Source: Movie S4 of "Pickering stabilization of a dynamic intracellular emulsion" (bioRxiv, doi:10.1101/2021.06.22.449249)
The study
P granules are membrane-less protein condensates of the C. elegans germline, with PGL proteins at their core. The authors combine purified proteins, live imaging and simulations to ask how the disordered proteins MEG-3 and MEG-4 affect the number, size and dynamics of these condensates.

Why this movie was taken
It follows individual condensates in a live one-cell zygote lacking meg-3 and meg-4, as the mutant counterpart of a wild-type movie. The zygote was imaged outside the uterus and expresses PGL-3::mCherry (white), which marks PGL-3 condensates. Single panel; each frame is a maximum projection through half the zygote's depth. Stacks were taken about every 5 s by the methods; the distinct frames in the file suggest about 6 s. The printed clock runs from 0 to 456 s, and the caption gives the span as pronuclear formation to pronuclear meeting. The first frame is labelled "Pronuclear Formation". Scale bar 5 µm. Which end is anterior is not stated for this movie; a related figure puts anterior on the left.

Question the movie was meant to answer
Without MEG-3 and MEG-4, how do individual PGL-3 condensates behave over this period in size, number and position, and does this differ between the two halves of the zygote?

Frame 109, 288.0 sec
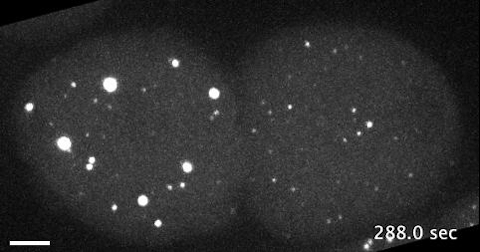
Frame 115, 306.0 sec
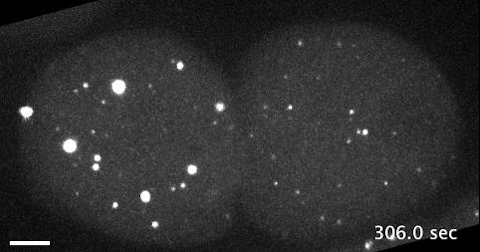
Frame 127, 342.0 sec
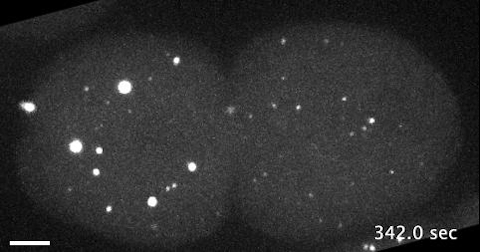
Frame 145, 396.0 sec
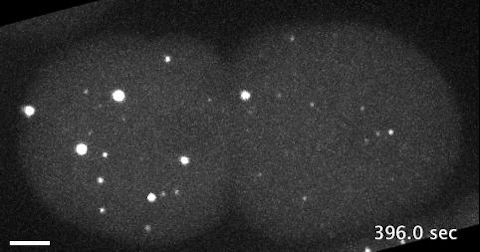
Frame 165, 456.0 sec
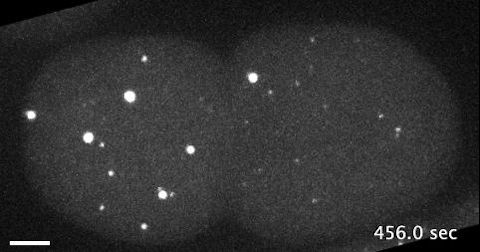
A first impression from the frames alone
Late shrinkage looks like similar diameter loss in large and mid-sized droplets, hinting at interface-limited dissolution. Seen: from about 306 to 456 s the largest droplet goes from about 2.0 to 1.6 µm. By my rough reading of the close-ups, each mid-sized partner goes from about 0.9-1.0 to 0.6-0.7 µm, so both lose about 0.3-0.4 µm in diameter. Established: diffusion-limited dissolution removes radius squared at a roughly constant rate, whereas interface-limited dissolution removes radius at a roughly constant rate. Inference: at the largest droplet's rate of radius-squared loss, the mid-sized droplets should have disappeared within roughly 100 s, yet they persist. Slow transfer across the surface could explain this, and would fit the lack of visible ripening. This is tentative because of saturation and the few droplets.

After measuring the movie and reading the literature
Mutant granules shrink together late, regardless of size
In one worm zygote lacking MEG-3 and MEG-4, all eight well-tracked P granules lose apparent size in one shared step late in the movie; this does not show that slow surface transfer sets the loss, an idea the paper already models, because uniform fading of the granules fits the data at least as well.

P granules in the C. elegans zygote are PGL droplets that normally dissolve at the anterior and grow at the posterior. Without MEG-3 and MEG-4 they are few, large and sluggish. The first reader saw that late in this mutant movie large and mid-sized droplets lose similar diameter, and suggested that crossing the droplet surface, not diffusion, limits dissolution.

What cannot be tested comes first: this is one saturated, bleach-corrected projection of one zygote, without volumes or FRAP.

The diameters are right for 4 of 4 droplets named: 1.99 to 1.57 µm for the largest, about 0.9 to 0.6 µm for the pair. The rule is looser in all eight: radius losses of 69 to 210 nm, scaling as radius to the power 0.73 with an interval of -0.17 to 1.08.

Timing matters more. A step fits better than a straight decline in 8 of 8 droplets, starting at 314-338 s in 7 and ending at 374-398 s in all. An earlier argument from sigmoid midpoints was not sound, because a straight decline gives the same midpoint. Posterior spots also fade more than before: 26 of 27 were lost or dimmer after 300 s, against 10 of 17 in an earlier interval, but many were faint and their timing is not established. A size law does not explain a shared start and stop.

Simple faults are not evident: cytoplasm drifts smoothly, the outline is stable, edges sharpen in 5 of 8 droplets though they widen in 2. But cores clip at 255, so the contour is the blurred flank. In simulated droplets, uniform dimming at fixed size gives nearly equal apparent radius loss at every size. Fitted to the eight droplets, proportional loss does best (43-46 nm), then dimming (52-55), constant radius loss (62-87), and one shared diffusion rate worst (106-127). The reader is right that a shared diffusion law fails; the data do not single out the interface.

The idea is already in the source paper. Its supplement assumes conversion-limited kinetics with a rate independent of radius, and Fig. 4G plots a nearly flat rate against radius. Later theory credits it. The late step is not described: Fig. 4I stops near 360 s. Averages in fig. S6B show mutant condensate volume rising to pronuclear meeting and then flat, which speaks against a general late loss. What remains new is one unreplicated step of unknown cause, so the finding scores low.

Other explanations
The percentages below concern what produces the similar loss across sizes; they overlap with the causes above.
1. Interface (conversion)-limited loss. For: shared diffusion law fails, and the paper adopts it on other grounds. Against: third of four fits; does not explain a shared start and stop. 20%.
2. Dimming at fixed size (bleaching, exposure, bleach correction). For: simulated exponent -0.17 to -0.40, so near-equal apparent radius loss; second-best fit. Against: halo factors differ among droplets, 0.14-0.56; bleaching is not a step; cytoplasm shows none. 30%.
3. Focus or depth change in a half-depth projection. For: a large droplet enters at the cleft and another at the lower edge near this time, and 2 of 8 edges widen. Against: outline stable, 5 of 8 edges narrow. 20%.
4. Loss proportional to volume. Best fit, but 8 droplets and an assumed point-spread function. 20%.
5. Diffusion-limited loss with one common rate: below 5%. Different driving per droplet could rescue diffusion, untested.

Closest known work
1. Source preprint 10.1101/2021.06.22.449249 (opened): nearest. Same zygote type, same interface-limited idea, rate-against-radius plot. Left as new: only an unreplicated late step in one movie.
2. PMC11424094, The exchange dynamics of biomolecular condensates (opened): credits Folkmann 2021 and Lee 2021 with conversion-limited transfer; exchange time linear in R if the interface limits, R squared otherwise. Theory and LAF-1 FRAP, not zygotes.
3. PMC8758715 (not opened): by title and first reference, commentary on the published source study.
4. PMC12107180, MEX-5-driven disassembly of PGL-3/RNA condensates in vitro (abstract only): no size law there.
The id tried for the published version was not in the open collection.

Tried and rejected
Watershed areas split saturated cores and gave false dips; replaced by radial-median contours. Sigmoid midpoints as proof of synchrony: a straight decline gives the same midpoint; replaced by the break test. Halo ratio as dimming test: ambiguous. Neighbouring embryo as imaging control: cropped, under the clock, leaves the field. Wild-type anterior size test: inconclusive.

